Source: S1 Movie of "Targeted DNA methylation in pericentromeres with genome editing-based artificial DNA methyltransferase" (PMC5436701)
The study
The authors fuse a bacterial CpG methyltransferase, SssI, to a TALE DNA-binding protein designed to recognise the mouse major satellite repeat (pericentromeric DNA), and test what the fusion, TALMaj-SssI, does in cultured cells and mouse embryos.

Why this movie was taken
To follow DNA methylation live from the 1-cell to the 2-cell stage. In vitro fertilised mouse (ICR) eggs were injected with RNAs for TALMaj-SssI, mCherry-MBD-NLS (a methyl-CpG-binding probe reporting methylated DNA) and histone H2B-EGFP (chromatin). Left column: enzymatically active SssI (WT). Right column: inactive mutant (T313D). Top row: mCherry-MBD-NLS, in grey. Middle row: H2B-EGFP, in grey. Bottom row: apparently the merge, MBD red and H2B green (not described in the caption). Spinning-disk confocal; z-sections about 1–5 µm apart, generally stacked into 2D images for time-lapse. Frame interval, total duration and scale are not given, and no clock is printed.

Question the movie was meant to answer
How do the level and distribution of the methylation probe behave over time in embryos with the active versus the inactive enzyme?

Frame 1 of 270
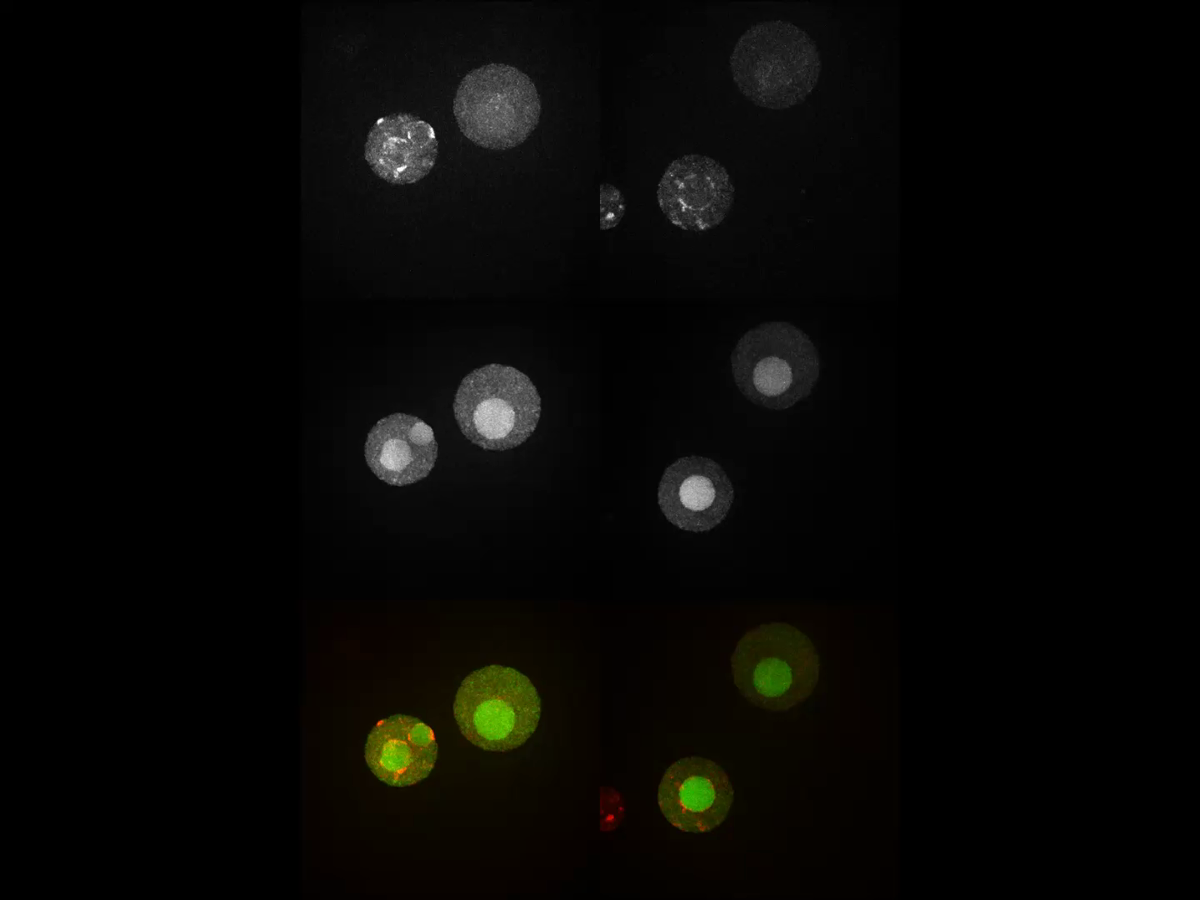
Each group shows one fertilised mouse egg whose sperm and egg genomes already sit in separate pronuclei. Normally these replicate and meet on a spindle at first mitosis, giving two cells with one nucleus each. DNA methylation mostly falls during this period, the paternal genome losing it fastest, while pericentromeric major satellite rings the nucleolar precursor bodies (PMC8321678). The experiment pushes against this: the TALE domain should carry SssI to major satellite, where active enzyme can add methyl groups to CpGs and T313D cannot. The inactive fusion therefore controls for TALE binding and for RNA injection.

In both zygotes the two pronuclei lie apart and differ in size; the larger is probably paternal. H2B-EGFP fills each one evenly, without condensed chromosomes, and concentrates in its nucleolar precursor body; the smaller active-enzyme pronucleus has two bodies. The cytoplasm is dark because both reporters are imported into nuclei, so the RNAs have already been translated.

The methylation probe already separates the parents. It is diffuse in the larger pronuclei, while in the smaller, probably maternal ones it forms bright clumps at the nuclear edge and around the nucleolar body. Both enzymes show this, so it probably reflects endogenous methylation. A round body beside the inactive-enzyme zygote, rich in MBD foci, is probably a polar-body nucleus.

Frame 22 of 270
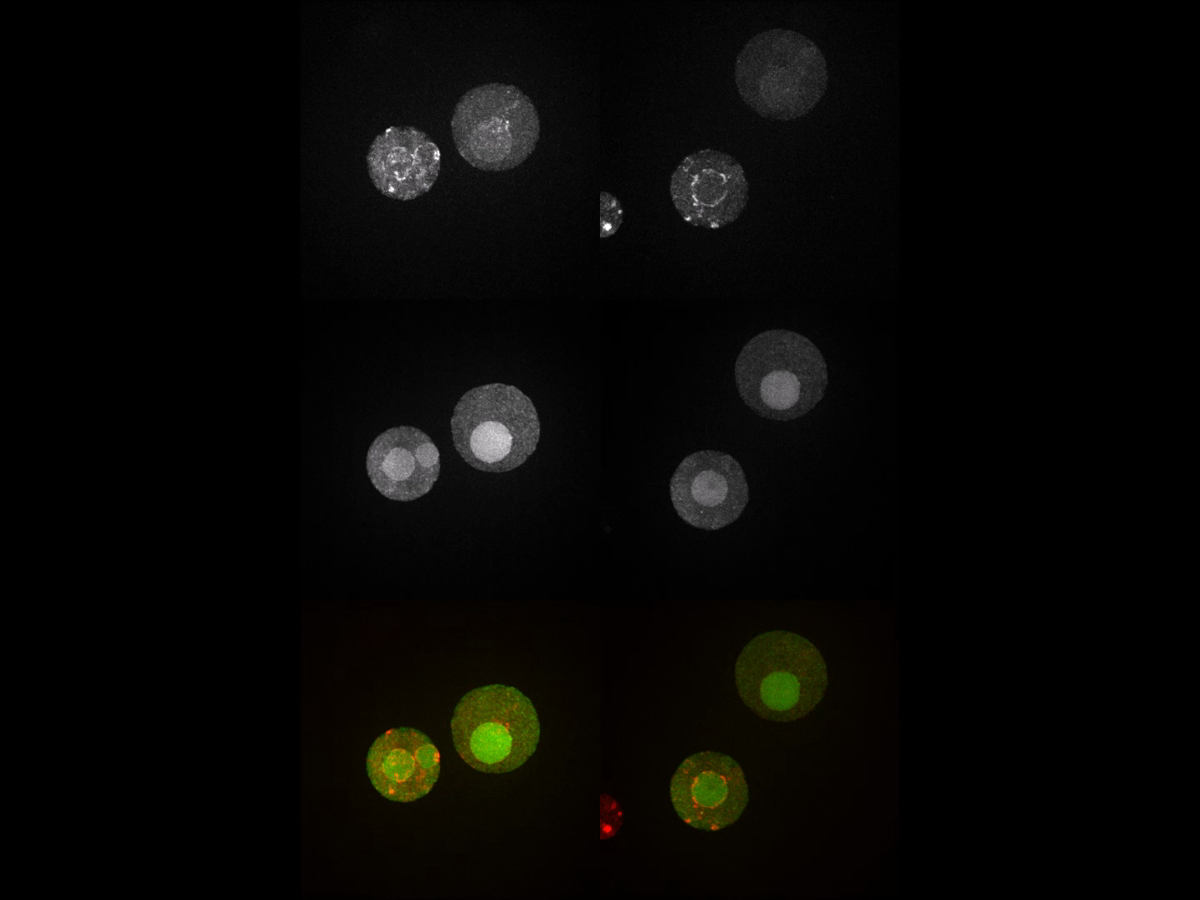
The zygotes remain in interphase while their pronuclei swell slightly and migrate toward each other. The gap between them shrinks by roughly a third in each zygote, probably through microtubule-based transport towards the egg centre.

The methylation probe begins to mark the larger pronuclei. In the active-enzyme zygote, small foci gather beside the nucleolar precursor body and the signal over it rises above the nucleoplasm; the inactive-enzyme one shows only a fainter disc there. Newly made probe may still be arriving, satellite may be gathering at the body, or SssI may have begun to act. With one zygote each and different probe brightness, these cannot be separated.

In the smaller inactive-enzyme pronucleus, MBD closes into a ring around the nucleolar body, the place where pericentromeric satellite is known to lie in zygotes, while other clumps stay at the nuclear edge. Its nucleolar body loses over a third of its H2B-EGFP while the surrounding nucleoplasm does not; the smaller active-enzyme pronucleus does this more mildly, and the larger bodies hold theirs. Bleaching would not be so selective, so free histone may be moving into chromatin, although a focus change could contribute. No chromosomes condense.

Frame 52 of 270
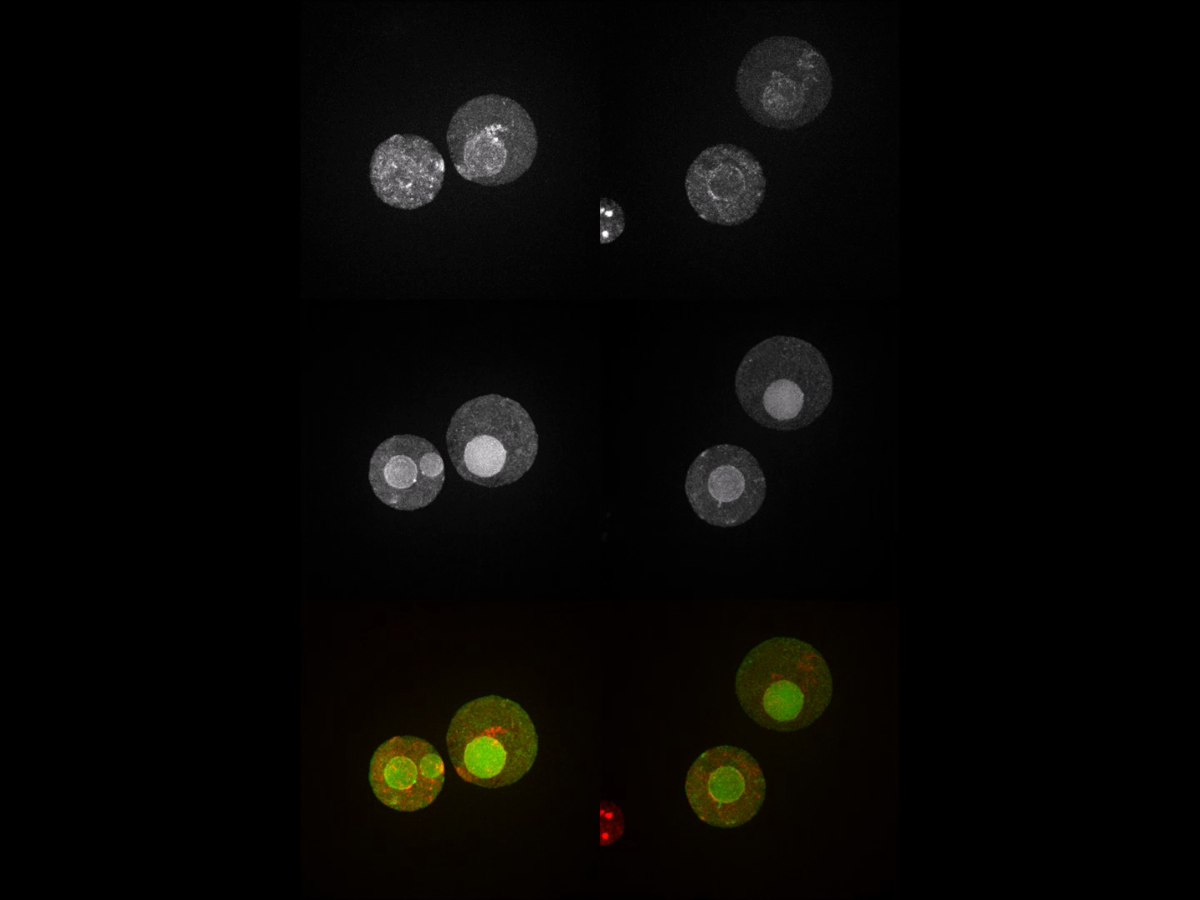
The pronuclei keep approaching, and methyl-CpG signal now builds up around the nucleolar precursor bodies of the larger, probably paternal pair. In both zygotes MBD gathers over the body and forms a cap on one side, more strongly with active enzyme; the inactive-enzyme pronucleus also gains a patch near its envelope. Perinucleolar rings of 5-methylcytosine are known to persist in the mouse paternal pronucleus (PMC3364968), so endogenous satellite methylation becoming visible as probe accumulates is enough to explain the pattern. The stronger cap could be an early effect of SssI, but probe dose may differ between two zygotes.

In the smaller pronuclei the bright clumps loosen into finer granules, and the ring around the inactive-enzyme body becomes thin. H2B-EGFP sharpens into a rim around these bodies, probably perinucleolar chromatin, which places the MBD rings on chromatin.

The gap between pronuclei falls to about half its frame 22 value in each zygote, leaving the active-enzyme pair almost touching. The chromatin stays uncondensed.

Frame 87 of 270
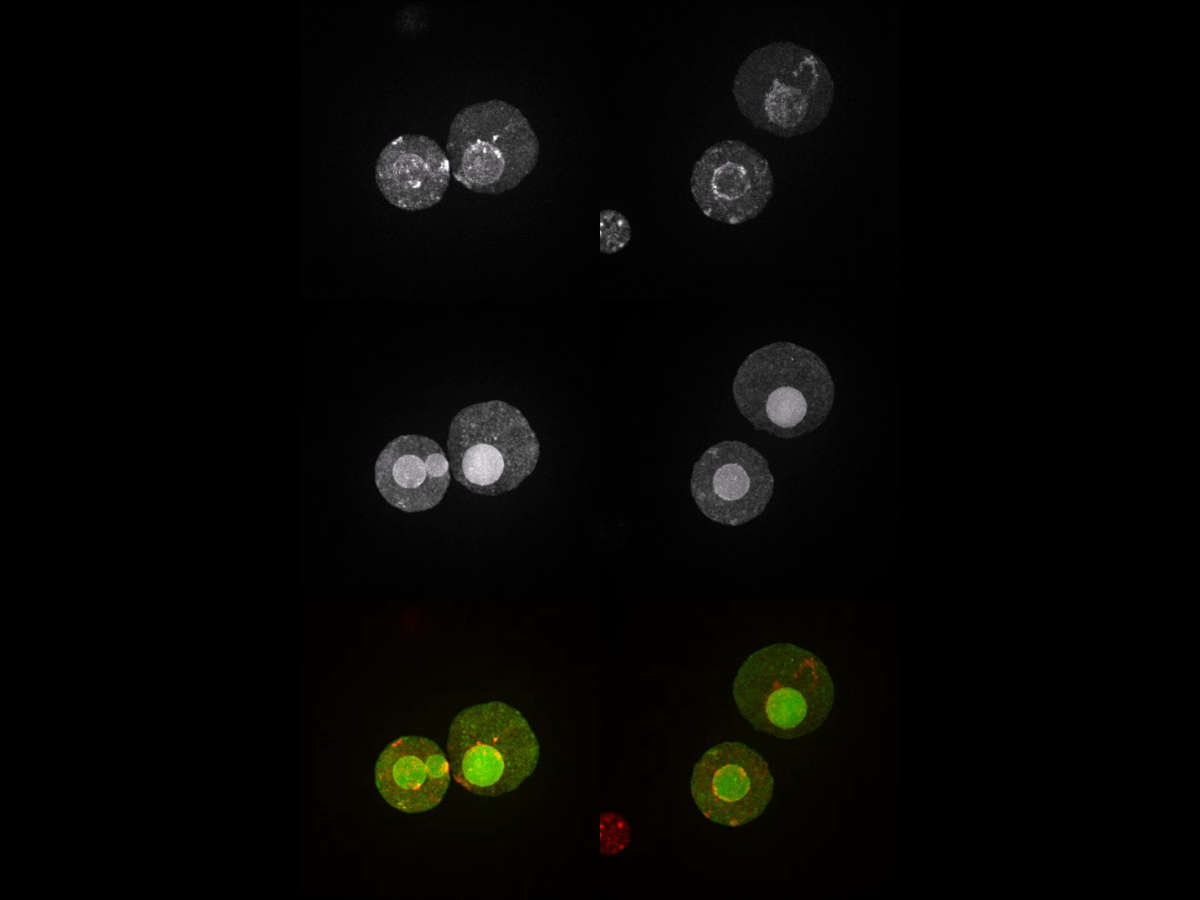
The active-enzyme pronuclei come into contact at about frame 70 and overlap slightly in projection by now, while the inactive-enzyme pair still has a small gap. Apposition brings the two genomes close enough to share one mitotic spindle.

Inside the pronuclei, MBD-marked chromatin reorganises around the nucleolar precursor bodies. In the larger active-enzyme pronucleus, the loose cluster compacts into a few bright foci against the body. In the larger inactive-enzyme one, the patch near the envelope draws out into a curved strand while a cap of strands persists on the body, and its smaller partner builds a stronger perinucleolar ring. Pericentromeric satellite is the likeliest material, since it lies around these bodies in zygotes, but the probe cannot identify sequence. Foci and strands form with either enzyme, so their presence does not require active SssI; only the brighter clumps of the active-enzyme zygote hint at added methylation.

In the smaller active-enzyme pronucleus, the two nucleolar bodies draw together and now touch or overlap in projection. H2B-EGFP fills the bodies and nucleoplasm smoothly, so condensation has not begun.

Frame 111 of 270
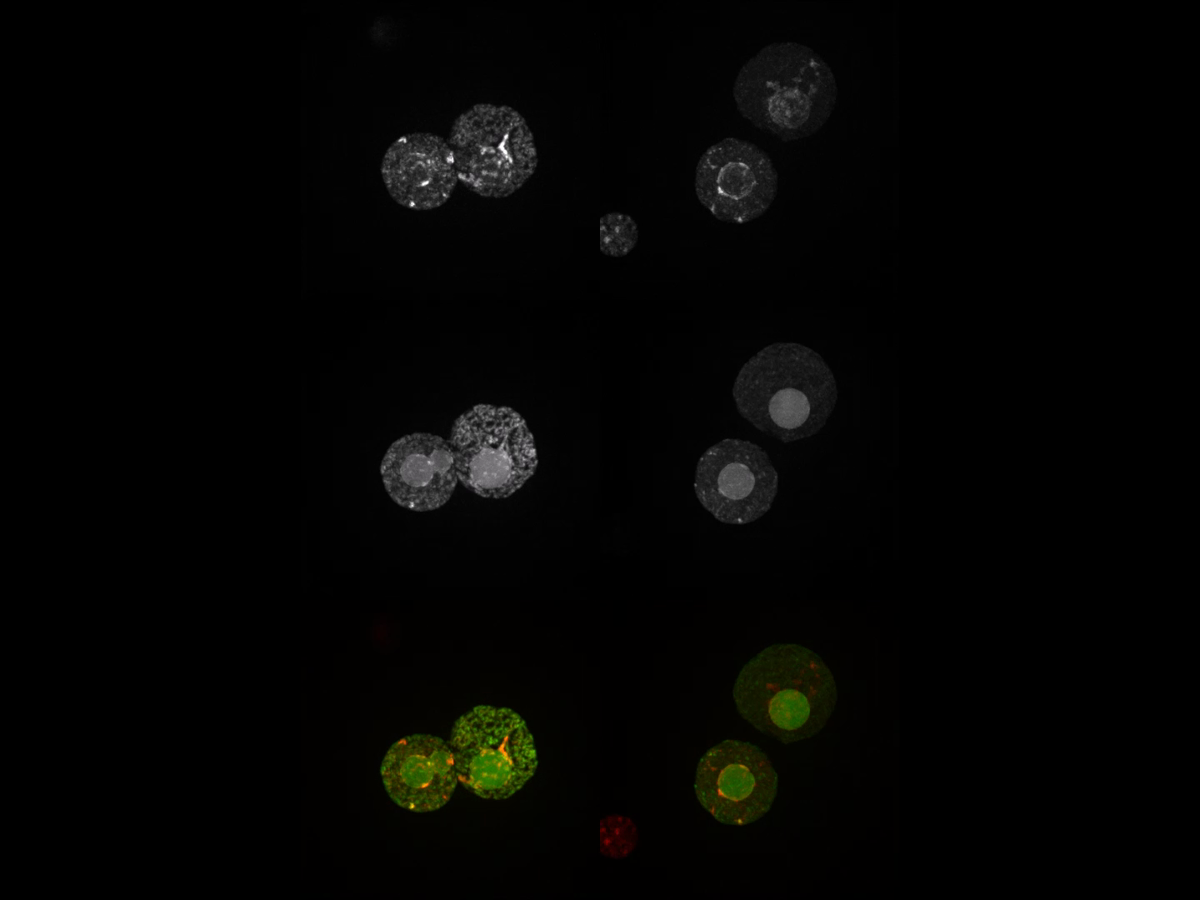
The larger active-enzyme pronucleus starts condensing its chromosomes, the first sign of mitosis in this zygote. Its chromatin turns granular from about frame 99, then within the last few frames coarsens into a mesh of strands with dark gaps, seen in both H2B-EGFP and MBD, because histone and probe both follow the DNA as it compacts. Its nucleolar precursor body loses H2B-EGFP contrast and a crisp border, as expected when such bodies break up in prophase. The bright MBD material beside the body draws out into a branched strand, so heavily marked regions of several chromosomes are probably joined there.

The smaller active-enzyme pronucleus coarsens more mildly, so the parental genomes condense slightly out of step. The two pronuclei now overlap more in projection.

Both inactive-enzyme pronuclei remain in interphase, with smooth chromatin and round nucleolar bodies, although the strand in the larger one breaks into clumps. One zygote per group cannot show whether SssI changes the timing. The late dimming affects every pronucleus and the polar body, so it probably reflects imaging or display rather than probe loss.

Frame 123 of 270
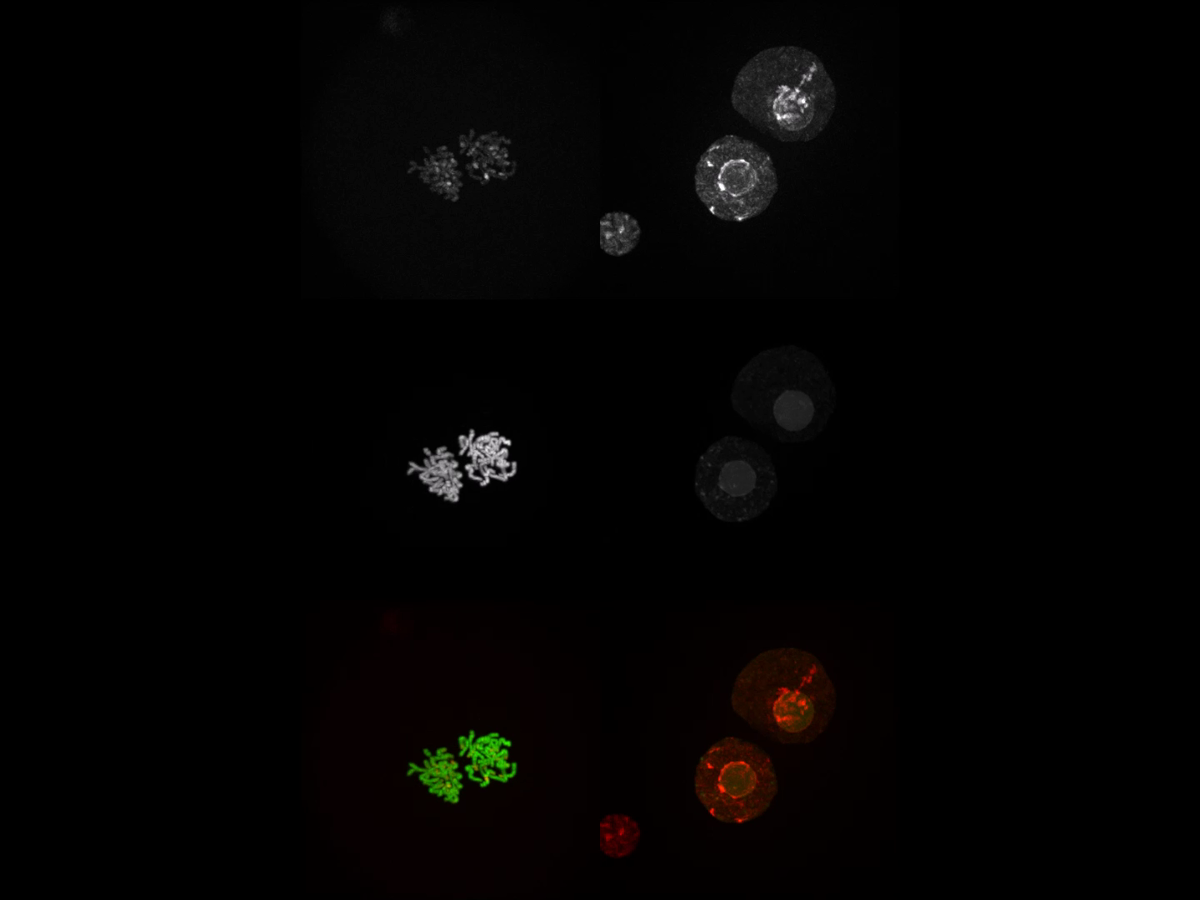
The active-enzyme zygote enters its first mitosis. The larger pronucleus, probably paternal, resolves into chromosome threads first and the smaller soon follows. The nucleolar precursor bodies vanish, and from frame 120 unbound probe spreads as a faint egg-wide haze, consistent with envelope breakdown. By now two neighbouring groups of short chromosomes draw inward, still separate, probably gathered by spindle microtubules.

The remaining MBD signal is chromatin-bound. Compact foci sit on the chromosomes, some at their ends, as expected for pericentromeric satellite on telocentric mouse chromosomes. The set from the smaller pronucleus carries somewhat more MBD per H2B along its arms, which fits a maternal genome that keeps more methylation.

The inactive-enzyme zygote remains in interphase, with MBD ringing the smaller pronucleus's nucleolar body and strands over the larger's, probably endogenous methylation. Its H2B-EGFP dims just as the other zygote's chromosomes become the brightest histone objects, and its MBD brightens together with the polar body as the other zygote's MBD falls. The two columns therefore probably share one display scale set by the brightest object, so the change from one frame to the next does not report enzyme effects on level.

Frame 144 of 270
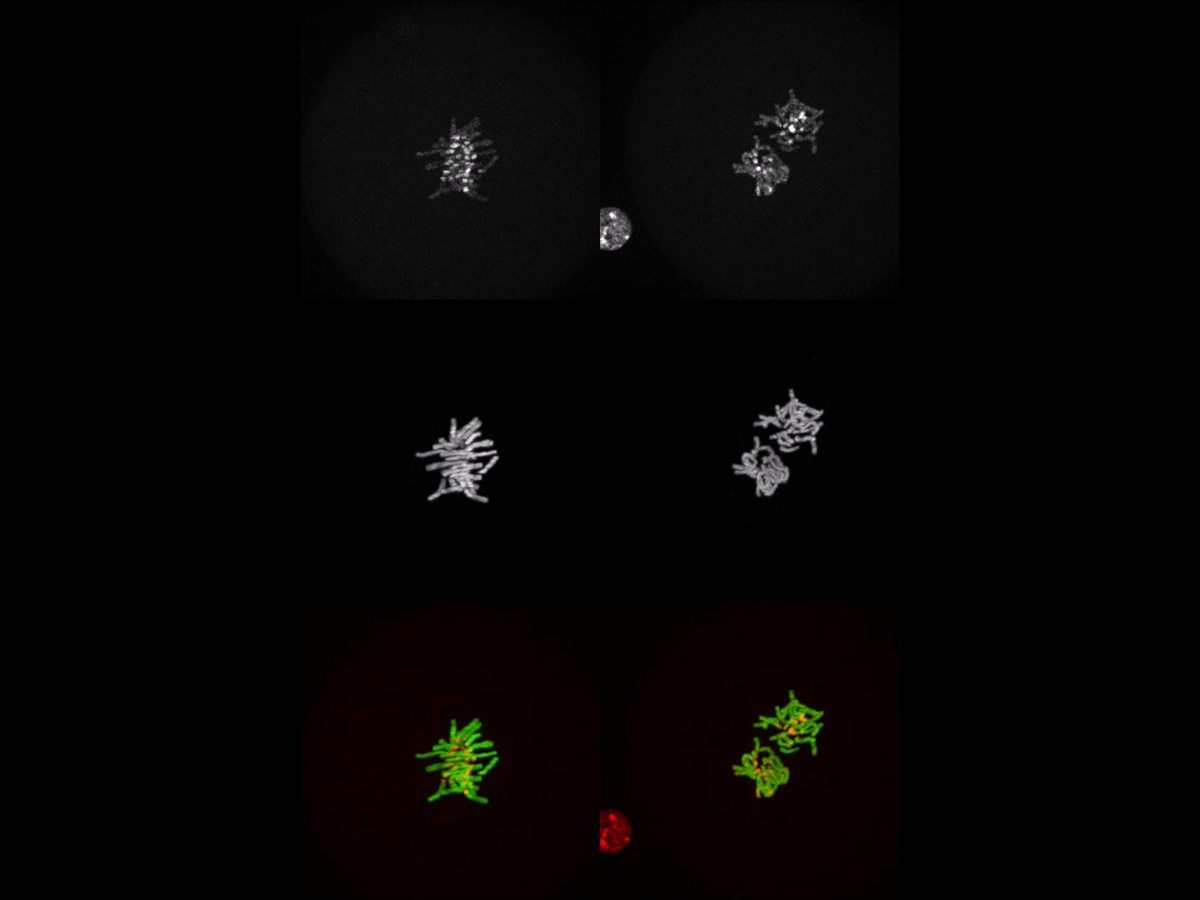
The active-enzyme zygote brings its two parental chromosome sets together and aligns them at metaphase. The sets interlock soon after the last note, then gather on one plate as spindle microtubules probably capture their kinetochores. Mouse chromosomes are telocentric, so centromeres sit at the equator while arms trail toward the poles. MBD foci concentrate along that midline, and the brightest chromatin rises from about twice to four times the typical level, supporting methylated pericentromeric satellite.

The inactive-enzyme zygote follows later: chromatin condenses into a mesh, the nucleolar bodies fade, and two chromosome sets appear and draw closer. The free probe spreads into a faint haze from about frame 141, consistent with envelope breakdown. The set from the smaller pronucleus is marked more evenly along its arms, while the other has dimmer arms and stands out by its foci, as expected for a maternal genome that keeps methylation and a paternal one that retains it mainly at satellite. Satellite-like labelling therefore does not require active SssI.

The foci in the active zygote brighten abruptly along with its cytoplasm and the polar-body nucleus beside the inactive zygote, suggesting rescaling rather than new methylation.

